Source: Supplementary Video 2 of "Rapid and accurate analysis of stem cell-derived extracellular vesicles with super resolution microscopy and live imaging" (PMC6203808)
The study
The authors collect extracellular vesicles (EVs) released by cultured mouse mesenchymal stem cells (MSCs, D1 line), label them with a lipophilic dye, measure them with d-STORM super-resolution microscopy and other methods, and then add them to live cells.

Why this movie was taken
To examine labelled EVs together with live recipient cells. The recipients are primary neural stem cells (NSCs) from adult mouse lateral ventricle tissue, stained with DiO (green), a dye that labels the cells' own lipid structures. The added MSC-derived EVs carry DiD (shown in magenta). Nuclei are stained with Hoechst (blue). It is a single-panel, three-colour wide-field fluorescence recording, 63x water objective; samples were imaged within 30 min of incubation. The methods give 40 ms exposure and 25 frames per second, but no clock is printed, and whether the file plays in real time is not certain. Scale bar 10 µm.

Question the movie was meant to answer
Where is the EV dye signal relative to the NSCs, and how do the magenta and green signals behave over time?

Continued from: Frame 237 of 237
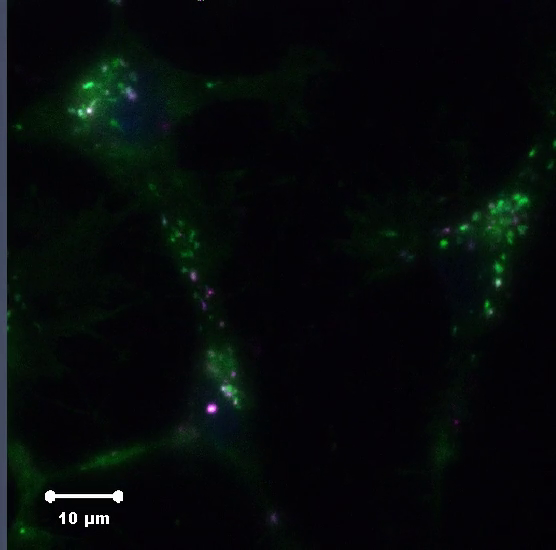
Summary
Recipient NSCs probably take MSC EVs into endosomes that motors carry both ways along microtubules, as in other cells; neither endosomes nor microtubules are labelled here. From frame 1, most DiD lay on or in the cells, partly sharing DiO puncta gathered beside nuclei and along processes. Most compartments rested or jostled while a few ran. In the process joining the left cells, one DiD carrier ran about 15 µm toward the lower nucleus without a backward step (frames 1-80). A faint DiD spot then left a dual-dye group there and ran about 9 µm to the upper cell (96-122), turned, and came most of the way back (125-163). The lower-left cell's brightest carrier left its perinuclear cluster (103-131), had stalled by 163-180, returned about 3 µm and reversed again (180-237). In its opposite process, another DiD spot went about 7 µm net outward (119-237), despite a late reversal. The right-hand cell's paired carriers met, separated and met again (131-237). Nominally the movie spans 9.5 s at 25 frames per second, but that would make the fastest runs about 10 µm/s, against under 1 µm/s to a few µm/s for EVs and cargoes on microtubules (PMC9982592). Playback is probably accelerated, so frame numbers are safer than seconds.

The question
Partly. EV dye is clearly cell-associated: about nine in ten or more of the DiD spots lie over DiO-stained cells, beside nuclei, over them and along processes (frames 1-237). Some puncta carry both dyes; many carry mainly one, with almost none of the other, so overlap is not simple signal bleed-through. Both signals move intermittently and in both directions while neighbours stay still (24-39, 52-80, 104-119), so drift cannot explain it. In the right-hand cell, one punctum's two dyes stay together through shifts both ways (1-131), the best evidence for a shared compartment. Contacts vary: the right-hand pair later separates (163-191), arguing against stable fusion; a DiO punctum and a DiD spot between the left cells look like one body for about 50 frames from 122; in the upper-left cell two EV-dye puncta stay in contact from about 157 to the end. Wide-field imaging cannot exclude surface EVs, and without a dye-only control DiD could mark transferred dye or aggregates; with a related dye, cells took up dye particles indistinguishable from labelled EVs (PMC12087298). No entry event was seen.

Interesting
1. The right-hand cell's punctum at the process base starts with both dyes, but its DiD falls gradually to roughly a tenth by the end while its DiO falls only by about a third. Most long-lived DiD spots lose far less, so bleaching alone is unlikely. EV dye may have been sorted away; defocus or exchange of neighbouring puncta are possible. Low confidence. Test with fast 3D imaging, bleaching controls and an EV protein tag such as CD63-GFP, with a recolored recipient dye.

2. EV dye also moves away from nuclei. In the upper-left cell's thin process, a DiD-bearing spot goes about 5 µm outward to the edge of view (80-187), and a second, DiO-rich carrier with faint DiD follows from the perinuclear cluster for about 9 µm (163-223). This could mean recycling, re-release or routine endosome shuttling. Movement is fairly certain, its purpose unknown. Test with Rab11, Rab7 and LAMP1 markers, nocodazole or motor inhibition, and collection of medium for re-released EVs.

3. DiD carriers travel both ways through the process between the left cells, one of them from near one cell body to the other and another out and back, so cargo might pass between cells. Movement is clear; transfer is speculative because cell ownership of the process is unknown. Test by giving each cell a different membrane marker and loading EVs into only one before co-culture.

